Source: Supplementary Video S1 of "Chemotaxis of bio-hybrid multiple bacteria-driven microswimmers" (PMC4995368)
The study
The authors attach several Serratia marcescens bacteria to 3.1 µm polystyrene beads and test how free bacteria and these microswimmers respond to the amino acid L-serine. A three-channel agarose device sets up a linear concentration gradient across the width of a flow-free middle (sample) channel, 500 µm wide and 200 µm high.

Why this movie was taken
The caption gives only the video number. The grey, phase-contrast-like image and 640 x 480 size match the recordings of free-swimming, unlabelled S. marcescens (40x phase contrast, 88 frames per second) rather than the fluorescent bead recordings; this match is an inference. The L-serine concentration, the side of the source channel, the playback speed and the scale are not given. Nearly the same view appears four times side by side, about 160 pixels apart; the paper does not explain this, and it may be a file artefact. No clock or labels are printed.

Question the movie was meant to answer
Probably, how do free-swimming bacteria move and distribute within the sample channel when L-serine may be supplied from one side?

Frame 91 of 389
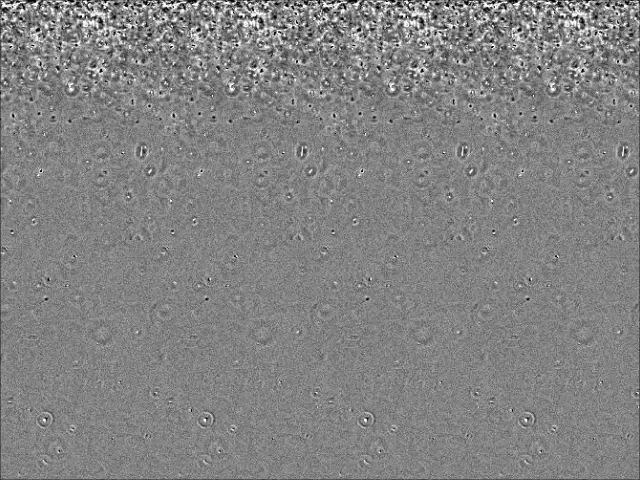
The swimmers are free-swimming bacteria, as the movie's opening title states, and probably *Serratia marcescens*, rod-shaped cells that propel themselves by rotating bundles of flagella. Earlier work describes this species as alternating runs and tumbles much as *E. coli* does, with about 1.3 tumbles per second (PMC4466791). In *E. coli*, motors turning counterclockwise bundle the flagella for a run, and clockwise turning loosens the bundle so that the cell tumbles and reorients. A cell too small to sense a gradient along its own length compares serine over time: serine binding to Tsr-type receptors lowers CheA activity and CheY phosphorylation, postponing tumbles, while receptor methylation resets sensitivity. Runs up the gradient therefore last longer, and the population drifts toward serine. The experiment asks whether that bias redistributes cells across a channel without flow.

The population is strongly uneven from the first picture. Cells crowd into a band along one side of the view, thin out over a short distance, and are sparse across the rest, where single cells appear as small phase-contrast specks or short rods. With no scale given, the view may cover only part of the channel's width. Ringed, blurred cells probably lie above or below focus in the deep channel. The view repeats four times, so this is one population, not four.

Such a band fits chemotactic accumulation near a serine source, but the source side is unknown, and wall trapping, oxygen- or pH-seeking or uneven loading could contribute. One frame cannot show swimming or whether the band is still growing.

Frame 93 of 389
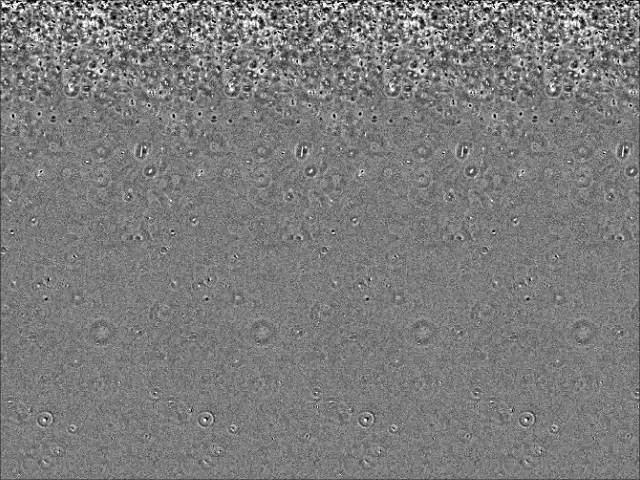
The bacteria have almost no time to move here. The two frames are only one recorded step apart, about 0.01 s at the presumed recording rate, while a run in this species lasts most of a second on average if it ends at the reported 1.3 tumbles per second (PMC4466791). Accordingly the cells inside the band keep nearly the same pattern, and the specks, the long rod and its neighbour in the sparse region hold their positions and orientations.

Holding still over so short a step cannot separate motile from immobile cells. Some faint rings in the sparse region look stronger or newly present, but the recorded detail rises across the whole field between these frames, so they need not be cells crossing depths.

The band's edge stays in place, and its stronger contrast need not mean recruitment. Drift up a serine gradient emerges only over many runs and tumbles, and this pair of frames cannot reveal that bias.

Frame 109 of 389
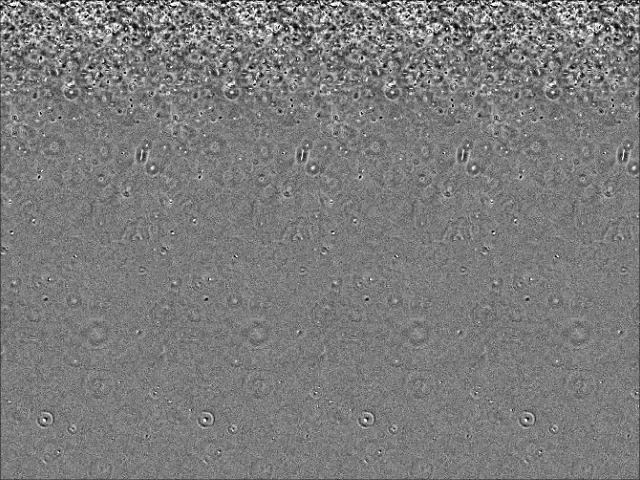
The population keeps its uneven distribution while individual cells move within it. Only about two in three frames of the file are new pictures, so this interval lasts about 0.12 s if each new picture is one frame of an 88-per-second recording. A swimmer would cover only a few body lengths, far too little for serine-biased runs to shift the band. Accordingly, the band's edge stays put, although the fine pattern inside it is almost completely replaced.

In the sparse region, many specks remain anchored, but the long rod edges away from the band while its neighbour edges toward it, so the two draw closer. The neighbour's bright centre and softer outline suggest a change in depth or tilt. Both are probably suspended or only loosely held. A large blurred ring also creeps sideways, and a small bright-centred body near it edges away from the band. Opposite courses side by side rule out one flow carrying them all; slow swimming, or currents that differ with depth, could each produce them. Other faint rings fade or emerge, consistent with cells crossing depths, though changing picture detail could do the same. No net movement toward or away from the band is evident.

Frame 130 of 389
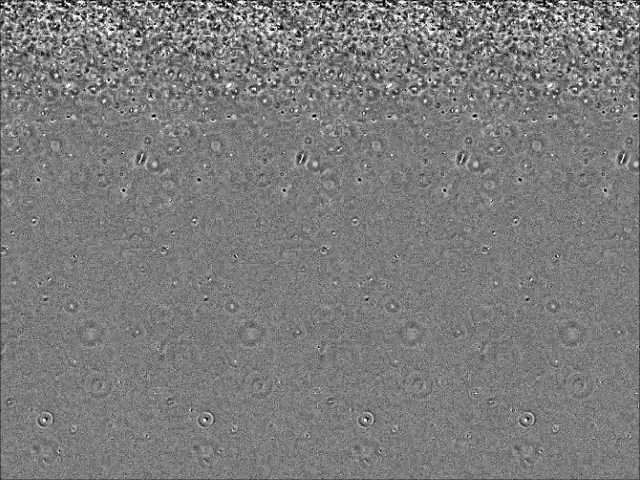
The bacteria show no clear net redistribution here. The band keeps its edge while its interior is reshuffled, as expected if cells exchange places within it faster than any serine bias could move the whole population. At the presumed recording rate this is only about 0.16 s, probably less than one run.

Slow, directed movements stand out in the sparse zone. The long rod tilts slightly and keeps edging away from the band, while its neighbour keeps edging toward it and blurs into a soft bright spot. A ringed object just beyond them also shifts toward the band as it shrinks to a compact dark spot, probably a cell entering focus. The large blurred ring keeps creeping sideways at a steady pace, and the small bright-centred body near it keeps moving away from the band.

These bodies move in different directions while several specks stay fixed, which argues against one strong flow through the channel. Their steady courses are unlike Brownian jitter; slow swimming or weak currents that differ with depth remain possible. None reveals a response to serine.

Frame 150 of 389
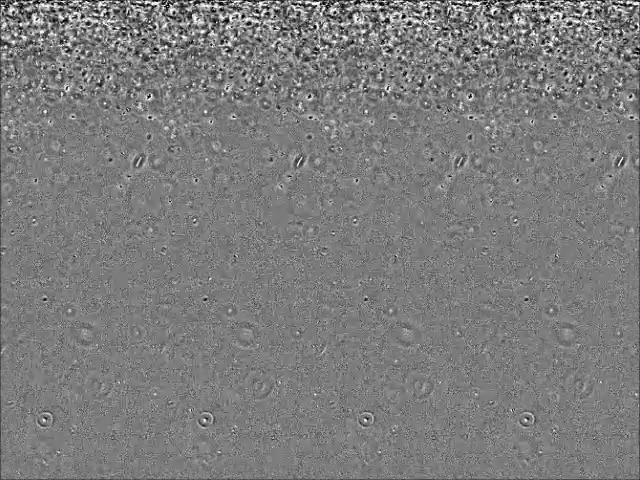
The bacteria still do not visibly redistribute: the band keeps its edge and the sparse zone gains no obvious stream of arrivals, while cells within the band continue to exchange places. Slowly moving bodies that can be followed in and beside the band go both ways, though more of them shift outward than inward. Over roughly 0.15 s at the presumed recording rate, this is too brief to reveal serine bias.

Changes in depth dominate near the long rod. A ringed object between the rod and the band condenses into a dark spot while edging toward the band, and late in the interval a second compact speck emerges beside the one on the rod's far side, so cells are probably moving into focus. The rod leans further and shifts slightly away from the band, while its neighbour fades as it keeps edging the opposite way, so they do not move as a linked pair.

The large blurred ring keeps drifting sideways and becomes less round, perhaps a turning cell, while the small bright-centred body near it keeps moving away from the band. Uniform flow therefore cannot explain both, though slow swimming and passive motion in different layers remain possible. Fine specks lost elsewhere may reflect compression rather than departures.

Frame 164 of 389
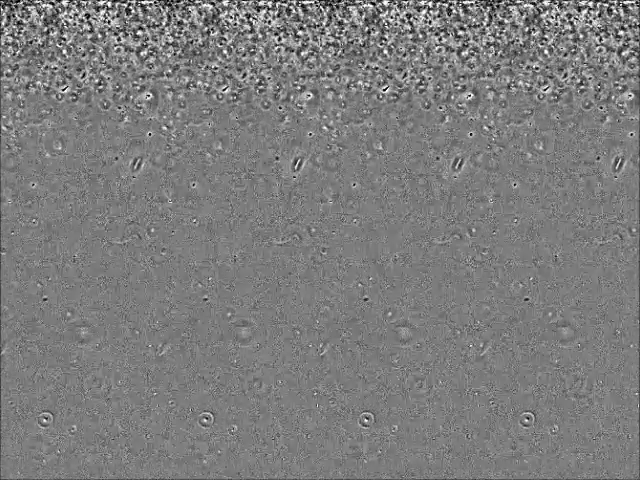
The bacteria keep changing depth and orientation without shifting the population. This interval lasts about 0.1 s at the presumed recording rate. The band's margin holds while its interior reshuffles, giving no sign of serine-biased drift. At the margin, one cell changes from a bright spot to a sharp oblique rod almost in place, probably tilting into the focal plane; whether it is free or held is not shown.

In the sparse zone, the long rod and a dark speck on its far side both edge away from the band, while the tiny speck at the rod's tip shifts crosswise and others stay fixed. The rod has kept this course from the start, which Brownian motion alone would not sustain, so it is probably swimming slowly or carried by a weak local current. The large blurred ring and its fainter companion lose contrast, but fine detail weakens across the whole sparse zone at the same time, so this need not be a departure from focus.

A faint curved streak appears and lengthens beyond the rod. It may mark an out-of-focus swimmer, but compression could leave such a trail, so it is not evidence of visible flagella.

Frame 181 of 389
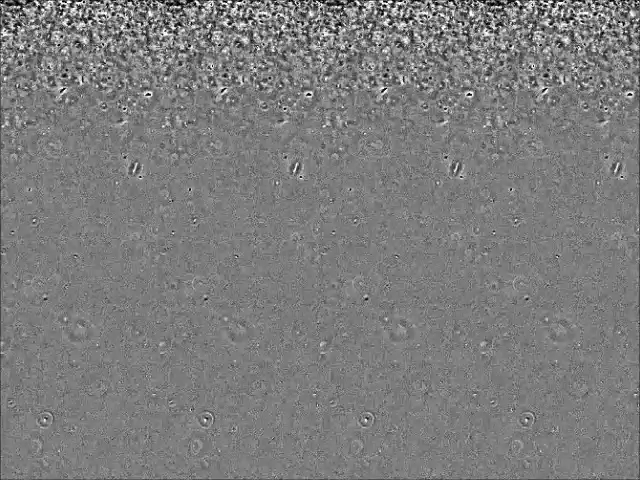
The bacteria still show no net drift. The band keeps its margin over about 0.14 s at the presumed recording rate, while its cells keep exchanging places. The oblique rod at the margin stays nearly in place, and a short rod a little deeper in the band swings from oblique to nearly upright while shifting slightly outward. Another dark cell sharpens just outside the band, and a previously steady speck nearby fades, so local focus changes can mimic arrivals and departures.

The long rod and the dark speck beyond it continue away from the band, also shifting slightly to the same side. Two specks flanking the rod slide the opposite way, about twice as fast as the rod. Each keeps a steady course, which Brownian motion would not; weak currents differing with depth or slow swimming in different directions could explain it. Neither course can yet be read as serine-directed.

The large blurred ring is clear again while still creeping sideways, so it has not left focus. The curved streak disappears abruptly, making compression more likely than a swimmer.

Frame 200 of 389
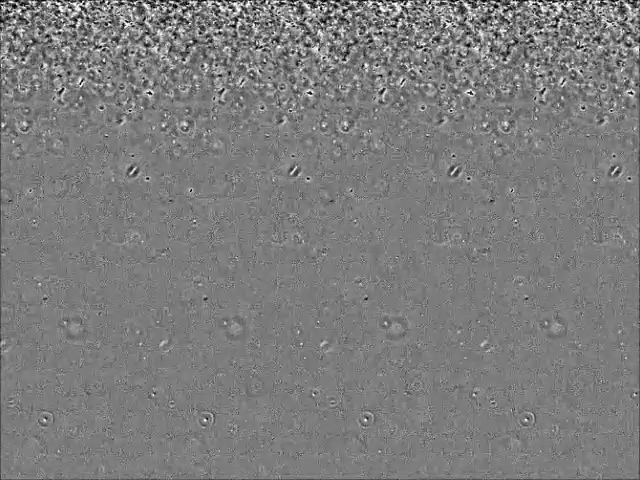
The bacteria keep reorienting and changing depth, but the population does not visibly move along the channel's width: the band's margin holds over roughly 0.14 s at the presumed recording rate, too short to show serine-biased drift.

At the margin, the oblique rod swings steeper while its short neighbour turns the other way, from nearly upright to oblique. Both also shift slightly outward, the neighbour continuing the course it was already on, so firm tethering is unlikely. Opposite turns argue against one shear flow rotating both, and probably reflect thermal rotation or weak flagellar torque. Just outside the band, a bright ringed cell emerges from a diffuse patch and a small ring condenses to a dark spot, most simply cells entering focus.

The long rod leans further as its two flanking specks keep sliding the opposite way, so these are not a linked group. The large blurred ring creeps sideways toward a bright spot that is itself moving steadily away from the band, as it has since the first frames. Their paths converge from different directions, so neither is an anchored landmark for the other.

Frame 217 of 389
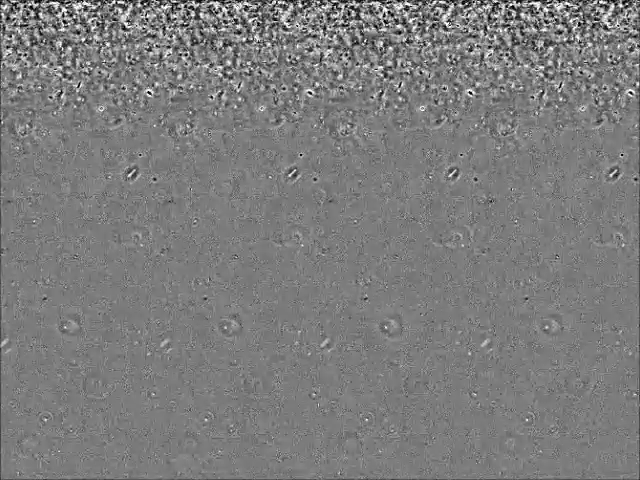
The bacteria keep turning over between depths while the population holds its place. The band's margin does not visibly move over roughly 0.14 s at the presumed recording rate, so there is still no visible serine-biased drift.

Just outside the band, the ringed cell that had come into view dissolves back into a diffuse patch, whose centre lies slightly farther from the band. Its compact dark neighbour turns bright-centred almost in place, as phase contrast does when a small cell crosses the focal plane. At the margin, the short rod that had turned oblique swings back toward upright while still creeping outward, and the other rod blurs. This reversal fits thermal wobble of slowly moving cells better than steady rotation.

The two specks flanking the long rod slide by nearly equal amounts, continuing their earlier direction, while the rod edges the opposite way. Such parallel, persistent motion excludes simple Brownian motion; a weak current at one depth or two cells swimming slowly on similar headings would both fit. The large ring now overlaps the bright spot, which is still moving away from the band, but different depths could produce this without contact.

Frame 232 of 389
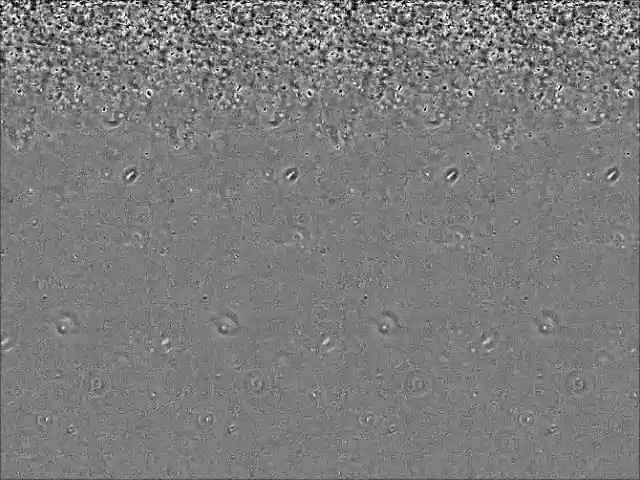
The bacteria keep turning and crossing focal depths without visibly redistributing. Over about 0.11 s at the presumed recording rate, the main band's margin holds, although more of the slowly moving bodies beside it shift outward than inward. Serine-biased drift remains undetectable.

Just outside the margin, the bright-centred cell becomes a small, dark, slightly elongated body and shifts a little sideways, consistent with tilting as it crosses focus. The nearby diffuse patch breaks into finer spots, and the group as a whole has moved farther from the band. It is probably several cells at different depths or a loose cluster, moving outward rather than only changing focus.

One speck flanking the long rod fades out while the other keeps sliding sideways, and a small bright speck sharpens on the rod's opposite side. The rod still edges away from the band. The bright spot inside the large ring, until now moving steadily away from the band, slows almost to a stop as the ring passes over it; whether they touch is not shown. A fainter ring farther from the band sharpens almost in place, consistent with a focus change, not swimming.

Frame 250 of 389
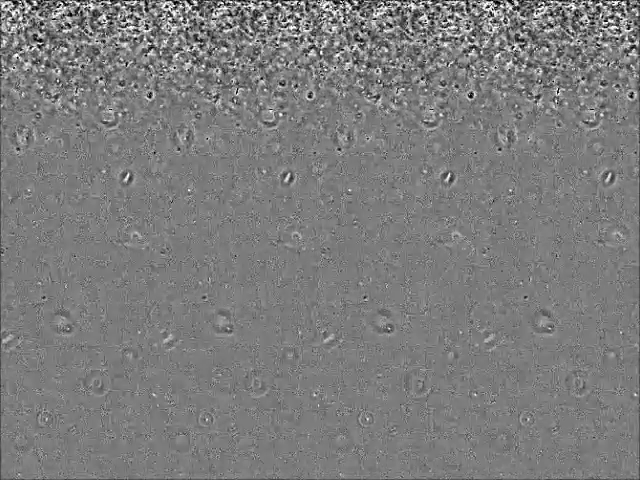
The bacteria still reorient and cross focal depths without visibly redistributing. Over about 0.14 s at the presumed recording rate, the band's margin holds while its interior reshuffles, so no serine bias is measurable.

Just outside the band, the small dark, elongated body turns until it lies parallel to the margin, almost in place. The oblique rod at the margin swings nearer upright, consistent with thermal or weak flagellar rotation. The nearby diffuse patch draws together into one oval with a dark spot at its far end and continues slightly outward. Its parts travel together, so a single out-of-focus body or loose cluster now seems likelier than unrelated cells.

The long rod steepens smoothly as it edges away from the band, while the remaining flanking speck keeps sliding sideways past it, each still on its own steady course. The large ring creeps on while its inner spot turns sideways, the opposite way, and comes to lie near its trailing edge. The two are therefore independent objects, probably at different depths, and the spot has changed heading; a reorienting cell or a different current layer could each explain that.

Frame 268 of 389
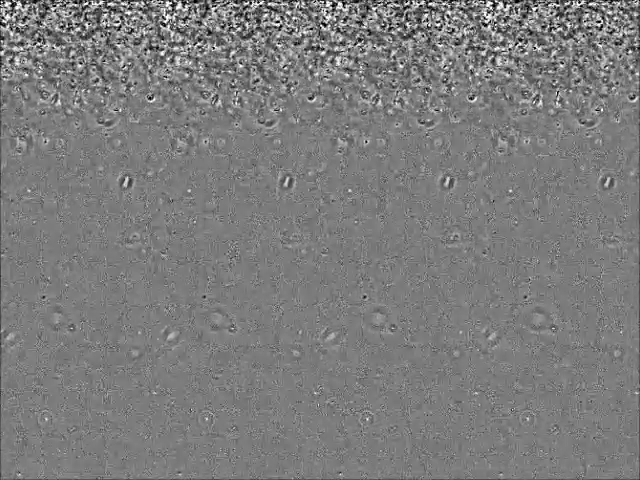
The bacteria still mix and turn without a visible net shift: over about 0.14 s at the presumed recording rate, the band keeps its margin while its interior reshuffles, again too brief to reveal serine-biased drift.

In the sparse zone, the large blurred ring clears the spot it had overlapped. The ring edges away and slightly toward the band as the spot slips the other way, so the two are independent bodies, probably at different depths. The long rod instead moves steadily away from the band and steepens. Slow swimming on different headings or weak currents differing with depth could each explain this; thermal motion alone could not keep the rod so straight.

Just outside the band, the diffuse patch loses its oval outline, and it and the small dark speck beside it both creep slightly farther out. Between the patch and the long rod, a broad bright-centred ring moves the other way, toward the band. Farther out, another broad ring fades within a few frames without travelling; it probably left focus, though compression may have erased its faint contrast.

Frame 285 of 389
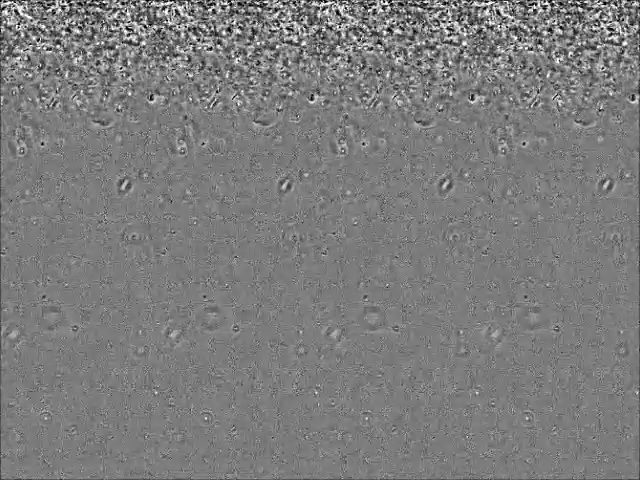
The bacteria still show no visible net movement across the channel. Over about 0.12 s at the presumed recording rate the band's margin holds, and several of the clearest movements run parallel to it, at right angles to the likely serine gradient.

Far from the band, three bodies slide the same way by similar small amounts: the spot the large ring had overlapped, an oblique bright body and a small ring, the latter two also edging toward the band. The large ring goes the opposite way, as do a curved object and a dark speck just outside the band, while other specks stay fixed. A shared current would explain the three, but most bodies lying this far apart head in unrelated directions, so chance agreement among slow swimmers is also possible.

The broad ring between the patch and the long rod keeps moving toward the band. The long rod still edges away but now leans over again, reversing its earlier steepening, so thermal wobble seems likelier than steady shear rotation. A ringed cell sharpens at the end of the diffuse patch, most simply entering focus, and a faint speck beside the long rod continues away from the band.

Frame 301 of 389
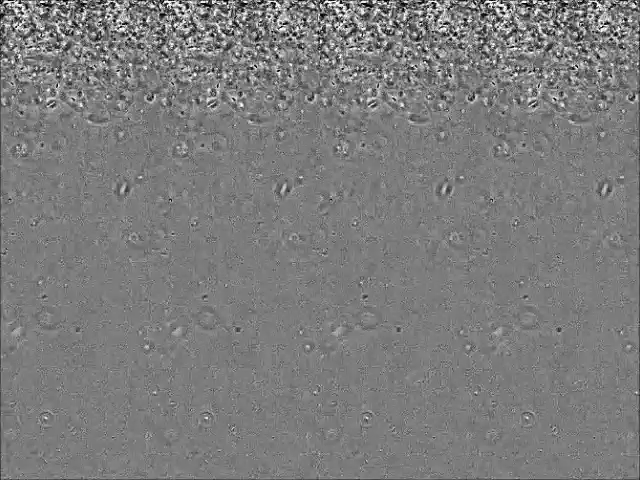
The bacteria keep mixing locally without visibly moving across the channel: the band holds its margin over about 0.12 s at the presumed recording rate, too short for serine bias to show. At that margin a few cells sharpen into short oblique rods almost in place, most simply by tilting or entering focus.

Just outside the band, the diffuse patch and its ringed cell draw together into one compact, round, bright-spotted body that keeps edging outward. The patch had split and merged before while travelling as one, which again favours a single turning body or loose cluster. The broad ring nearby continues the other way, toward the band, and shrinks around a brighter centre, as a cell nearing focus would.

The opposed sideways drifts persist far from the band: the oblique body, small ring and dark spot continue one way while the large ring goes the other. Layered currents or slow swimming on separate headings would both fit. The small ring also tightens, probably nearing focus. The long rod still edges away from the band but steepens again; this second reversal supports thermal wobble. The faint speck beside it also shifts away from the band and crosses sideways faster than the rod, so the two need not share a current.

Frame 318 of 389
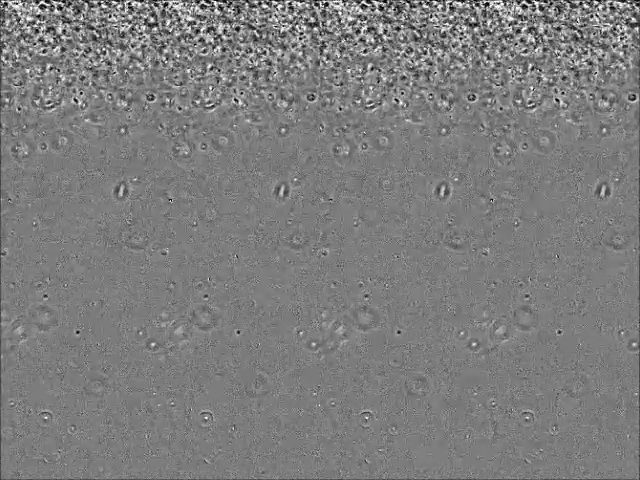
The bacteria still hold their uneven distribution, with the band's margin steady over about 0.12 s at the presumed recording rate, so serine bias again cannot be read. Just outside the band, a small speck beside the diffuse patch opens gradually into a bright-centred ring, and the broad faint ring next to it gains contrast, both nearly in place. They probably move along the optical axis, by swimming, sinking or thermal motion. The ringed cell nearer the long rod keeps moving toward the band, now compact and bright-centred. Far from the band, a broad ring reappears exactly where one had faded earlier, so it was probably there throughout.

At the margin, the oblique rod turns smoothly toward the margin's line and curves into a ring-like arc. A real tilt or depth change is likely, because the change passes through every intermediate shape.

The small ring and oblique body keep sliding opposite to the large ring, while the dark spot beside them creeps slightly away from the band. The long rod still steepens and edges away from the band, and its faint companion shifts the same way and across.

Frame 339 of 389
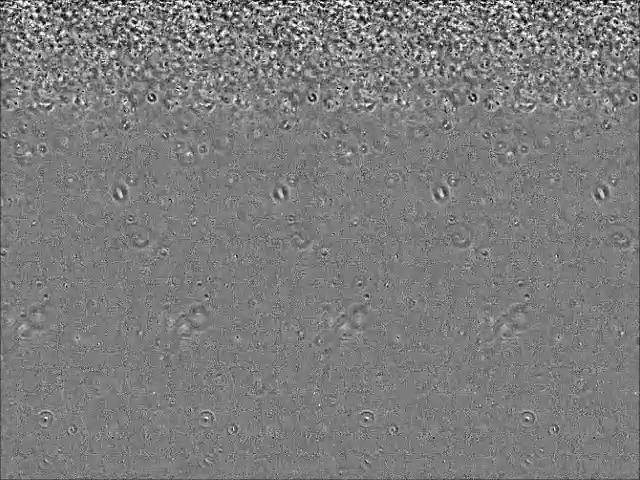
The bacteria keep crossing depths while the population holds its place: over about 0.16 s at the presumed recording rate the band's margin shows no clear step, so serine bias remains unreadable. Just outside it, two near neighbours go opposite ways. A faint oblique body sharpens as it creeps steadily away from the band, while a ringed cell continues the steady course toward it that it has held since it was a broad ring farther out. Such opposed, straight and slow motion suggests individual swimming or different depths rather than a shared response, and is too persistent for thermal motion alone.

The broad ring that had gained contrast fades, and the diffuse patch breaks into finer spots. A new speck comes up beyond the long rod and then stays, most simply entering focus, while a small ring far from the band sharpens in place. The rod rounds in outline and tips past upright to the other side, as if wobbling or tilting.

The dark spot that had moved with the small ring turns pale and slips away from the band, as expected of a small cell crossing the focal plane while it travels. The oblique body and large ring blur together, making their opposed drift hard to follow.

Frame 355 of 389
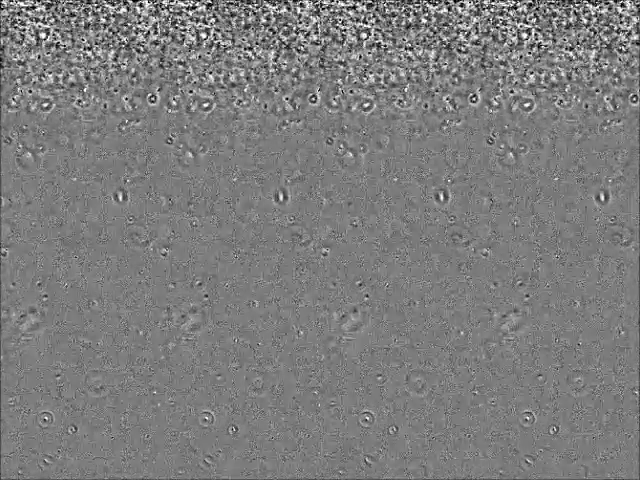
The bacteria keep changing depth and orientation, while the band's margin holds over about 0.12 s at the presumed recording rate. Among bodies that can be followed in and beside the band, about twice as many shift outward as inward (112 against 59), the opposite of recruitment, although so short a time cannot reveal serine bias. At the margin, the blurred arc that grew out of the oblique rod gradually closes into an oval ring around a bright, slanted centre without much sideways movement, a real tilt or depth change.

Just outside the band, the compact cell that had been moving toward it gives way to a longer body lying nearly parallel to the margin, with a bright spot left beside it. A rod tipping flat could do this, but two cells coming into focus together fit better. The oblique body nearby keeps creeping away from the band and sharpens. Its slow, steady path could be slow swimming or drift, since the time scale is too uncertain to exclude either.

The long rod also edges away while swinging upright, again reversing its lean, as thermal wobble predicts. Farther out, the broad faint ring shows again at its old place, a change of depth or picture detail rather than an arrival.

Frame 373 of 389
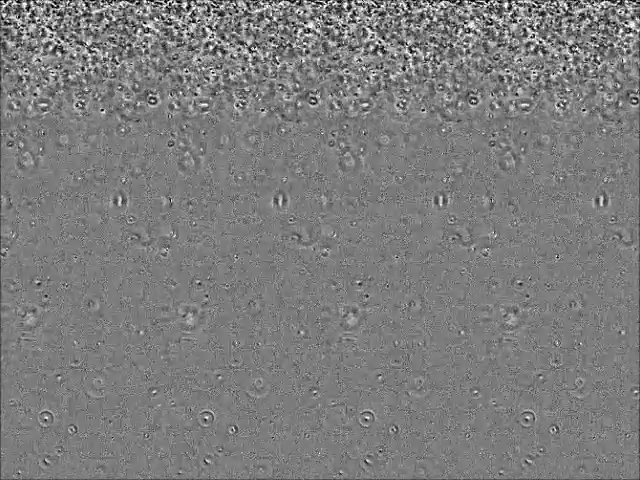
The bacteria keep turning and crossing focal depths while the band's margin shows no clear step over about 0.14 s at the presumed recording rate. Followed bodies in and beside the band still lean outward (116 against 68), but this is again too short to reveal serine bias. At the margin, the slanted bright centre inside the oval ring swings gradually until it lies parallel to the margin and narrows to a bar, without moving off. This smooth turn fits a real cell rotating by thermal motion or weak flagellar torque.

Just outside the band, the elongated body loses its sharp outline, passes through a blurred arc and breaks into faint spots. No path leads away, so it more likely left focus than swam off. A small ringed spot stays beside it on the side away from the band, which makes two separate cells likelier than one rod.

The long rod stays nearly upright as it creeps farther from the band. To one side of it, a narrow dark body sharpens progressively from a faint smudge, nearly in place, as expected of a cell entering focus. Farther out, the broad faint ring loses definition without travelling, consistent with another depth change or lost detail.

